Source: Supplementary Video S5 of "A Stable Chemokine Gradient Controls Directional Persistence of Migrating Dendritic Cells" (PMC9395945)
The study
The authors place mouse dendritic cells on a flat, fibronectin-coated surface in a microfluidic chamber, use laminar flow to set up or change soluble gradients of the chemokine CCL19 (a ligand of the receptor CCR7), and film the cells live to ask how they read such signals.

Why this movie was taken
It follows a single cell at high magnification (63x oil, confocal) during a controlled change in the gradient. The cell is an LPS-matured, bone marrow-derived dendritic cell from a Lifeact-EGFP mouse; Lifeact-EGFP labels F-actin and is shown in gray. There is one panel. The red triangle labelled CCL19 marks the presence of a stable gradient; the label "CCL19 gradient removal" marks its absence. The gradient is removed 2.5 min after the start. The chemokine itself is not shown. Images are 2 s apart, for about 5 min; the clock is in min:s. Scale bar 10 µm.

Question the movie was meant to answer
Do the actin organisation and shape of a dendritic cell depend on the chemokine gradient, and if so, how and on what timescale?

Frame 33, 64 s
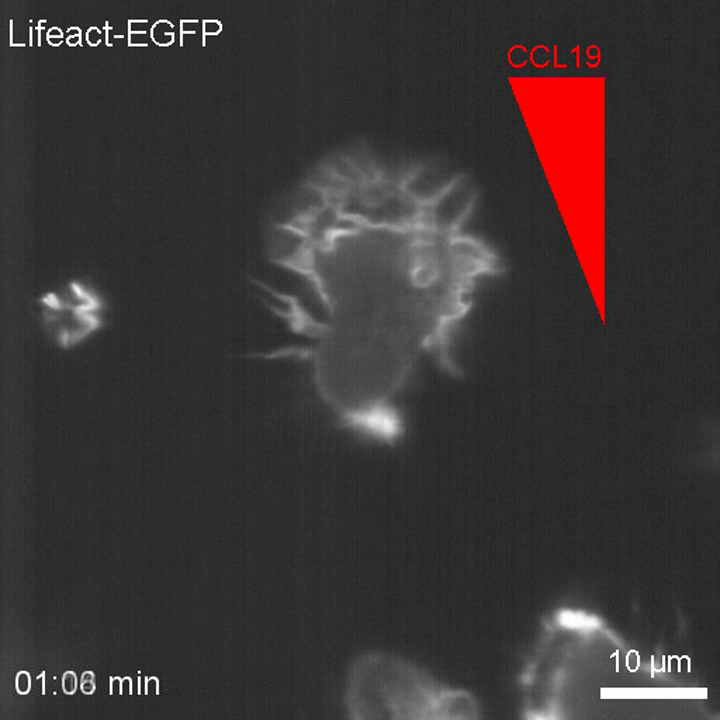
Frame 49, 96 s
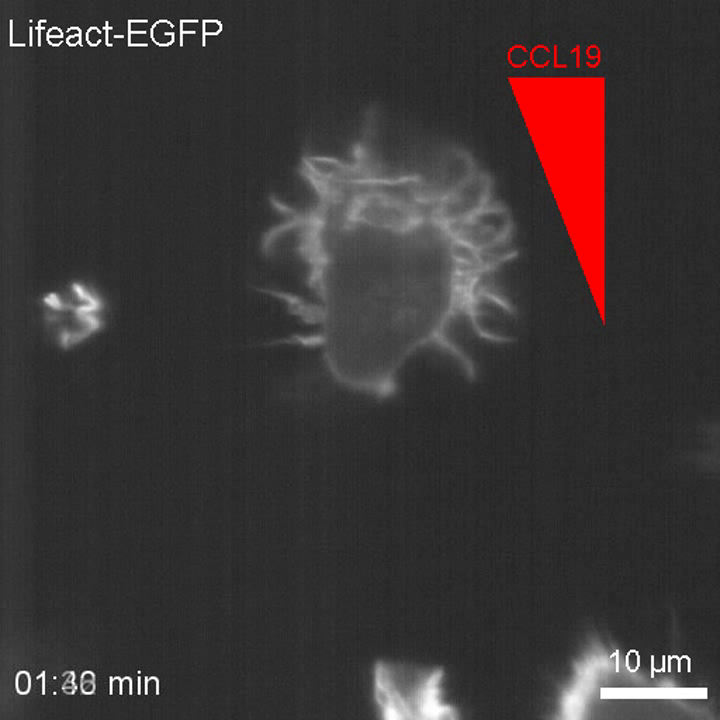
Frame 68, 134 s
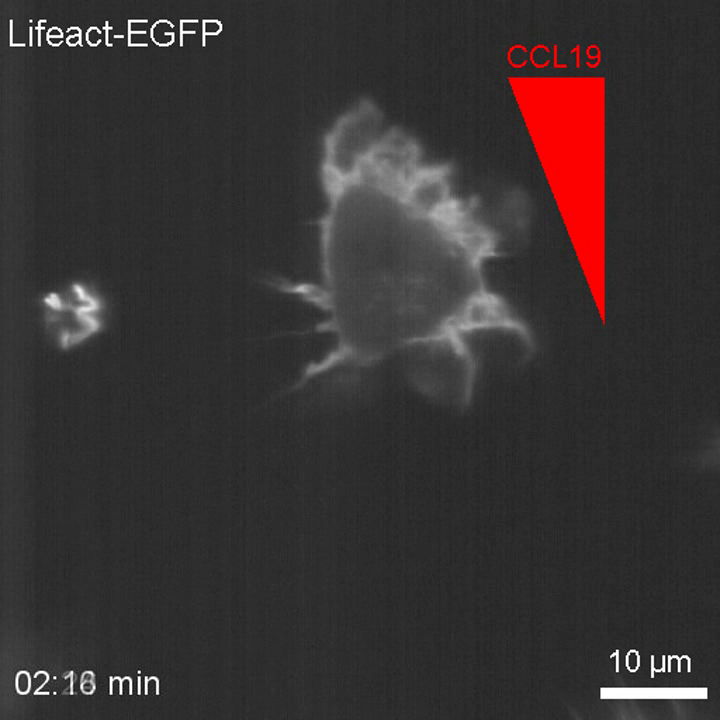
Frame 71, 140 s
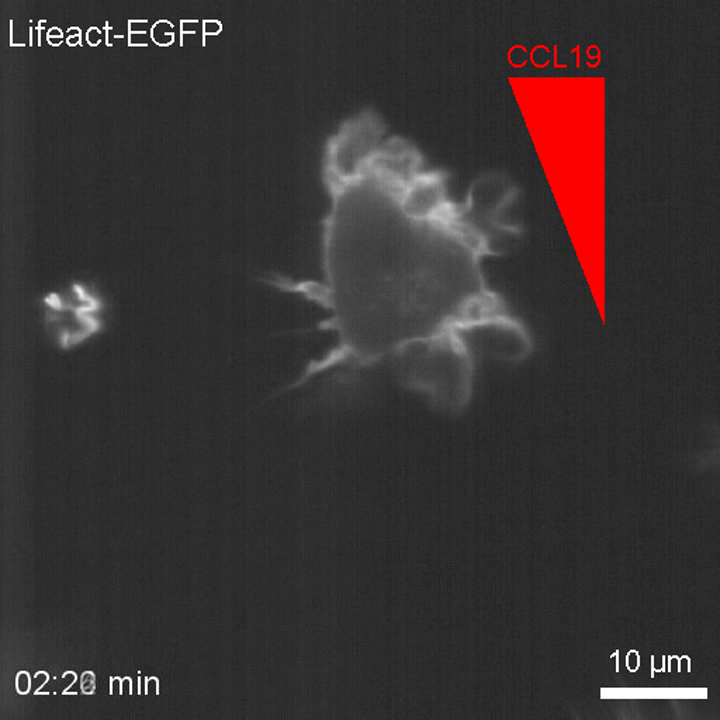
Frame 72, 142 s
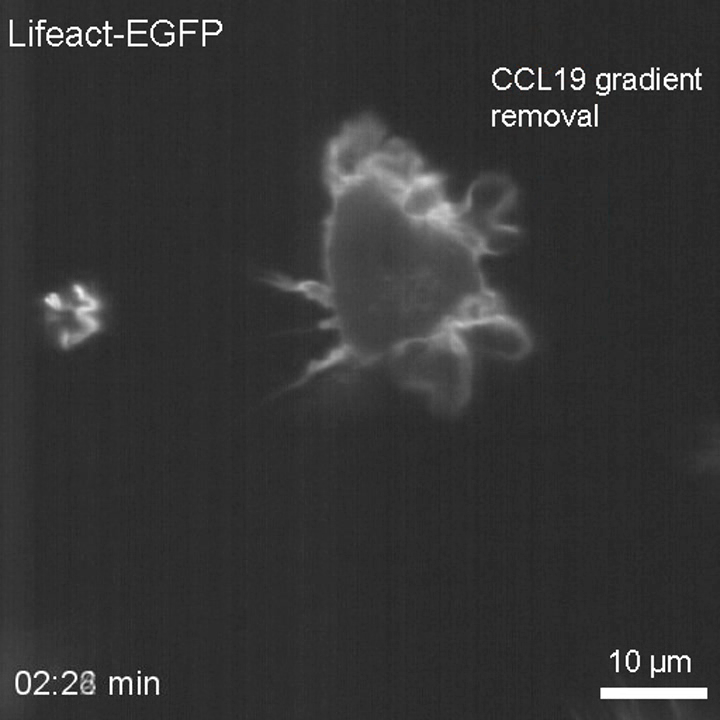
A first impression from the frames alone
Rear is lost first and front stalls second, all while the gradient is still labelled as present. Seen: the dense F-actin cap at the rear shrinks to a point by about 90 s and is only a dim knob by 96 s. The up-gradient advance stalls at about 116 s, the front skews into an oblique band, and the leading corner starts withdrawing at about 120 s, some 20 s before the label. Known: in motile leukocytes generally, a contractile rear and a protrusive front support each other. Inference: loss of the rear module may destabilise the axis, so the cell may already have been leaving a polarised phase when the gradient was removed. That would complicate reading the later collapse as purely gradient-driven. An unlabelled earlier change in flow is the main alternative.

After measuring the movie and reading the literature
Cell front reverses before the chemokine is removed
In the one cell filmed to show that removing a chemical signal makes an immune cell pull in its front, the bright actin at its back had faded and the cell had begun backing up about 25-30 seconds before the stated removal; why it did so is untested.

What could not be tested comes first. The movie has no tracer, no unswitched control cell, no myosin marker and no z-stack, and tracks in Video 3 could not be extracted to give a base rate of pauses. Everything below concerns one cell.

The film follows a mature dendritic cell climbing a CCL19 gradient that is switched off at 2.5 min. The first reader noticed that bright actin at the rear disappears, then the front stalls and turns back, before the removal label. That sequence is real. Very bright rear F-actin covers about 7 µm2 at 64 s, under 1 at 88 s and none at 96 s. Front, rear edge and centroid are furthest forward at 114-120 s at three of three thresholds, and the front is retreating at about 9 µm/min when the label appears. The movie is a running mean that blurs time by about 8 s, too little to explain the lead.

Was the gradient altered earlier? In the paper's Fig. 5B the background drops at about 157-160 s by eye, while front tips turn near 114, 133 and 145 s: three of three lines come first. That the background is the tracer is inferred from Methods. The text instead says that lamellipodia retract upon removal. For this cell, the onset of retreat is weak evidence for that. The shrinkage is undecided: its change point, 140-154 s, lies near the switch but mostly before the background drop, and area had also dipped around 112 s.

The paper's general conclusion does not fall with this cell. In a second cell, two of three front lines turn at or after the first removal, and the population stops within about 50 s.

The proposed cause is untested and fits poorly. While the cap vanished the front sped up from about 4 to 9 µm/min, and the rear edge kept advancing. An earlier fading of the cap, at 24-48 s, was followed by faster advance, so one of two fadings led to a stall. A simpler inference is that the cap marks a burst of tail contraction, followed by a front surge that then falls back.

The nearest opened paper shows that, in neutrophil-like cells, a retracting edge keeps retracting whatever the receptor input. What is left as new is one dendritic-cell example and a caution about timing in Fig. 5A,B. Unswitched cells filmed with a tracer would decide; none of four other movies opened allows it.

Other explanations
(1) Unlabelled earlier change in gradient or flow, about 18%. For: retreat runs smoothly across the label. Against: Fig. 5B background falls after the front turns on 3 of 3 lines; Table S1 lists the switch at 2.5 min; clearance completes within 14 s; left debris shows no shift at 116-120 s and drifts in x only after about 145-180 s, but that reading is confounded by its shape changes.
(2) Rear loss causes front failure, as first proposed, about 12%. For: order fits once. Against: front speeds up after the fade, and the earlier fade (24-48 s) was not followed by a stall.
(3) Purely gradient-driven onset, the paper's reading, about 5% for the retreat in this cell. The shrinkage is undecided: its change point (140-154 s) lies close to the stated 150 s, but mostly before the background drop at about 157-160 s, so it does not cleanly separate the two either.
(4) Time-base or averaging artefact, about 5%: window about 8 s against a lead of 25-30 s.
(5) Remaining about 5%: other, unknown. Separately, part of the rear dimming could be the cap leaving the confocal plane; the rear outline stays sharp to 120 s, but without a z-stack this is not excluded.

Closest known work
PMC9395945 (source, opened): same cell; Fig. 5B plots the early front withdrawal, but the text attributes retraction to removal; rear not analysed.
PMC10150694 (nearest other paper, opened, passages): HL60 neutrophil-like cells; a retracting edge commits to retraction regardless of receptor input until finished, and fronts and rears are self-reinforcing local programs. Same: retraction not dictated by the instantaneous receptor signal. Differs: cell type, split fronts in channels, no gradient removal, no cap loss before a front stall.
PMC8595366 (abstract only): in HL60 cells, the rear of strongly polarised cells resists new receptor input through myosin II. Differs: no stall in a gradient.
PMC4491822 (abstract only): immature dendritic cells slow when myosin IIA moves transiently to the front. Differs: immature, myosin rather than F-actin.
PMC6474329 (abstract only): myosin II needed by mature dendritic cells mainly in high confinement; the cell here is unconfined, which weighs against an essential rear.
Left as new: one example, in a mature dendritic cell on a flat surface in CCL19, of rear-cap fading, front surge, then stall and reversal before removal; and the timing caution for Fig. 5A,B.

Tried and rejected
Debris as a flow or drift marker: y is stable (about 0.3 px) but x is confounded by shape change. Fixed 35-px rear band: misses the rear actin at 0 s, replaced by the rear fifth of body pixels. Automatic extraction of track dots in Video 3 for a base rate of pauses: 216 mixed objects, not usable. Lag correlation: too few cycles. Figure pixel values could not be loaded in the sandbox, so Fig. 5 times are read by eye. An earlier wording of mine, that shrinkage simply follows the switch, was withdrawn: area also fell around 112 s, and the later change point mostly precedes the Fig. 5B background drop. Searches for the same rear-then-front order in dendritic cells found none, which is only a title and abstract search.

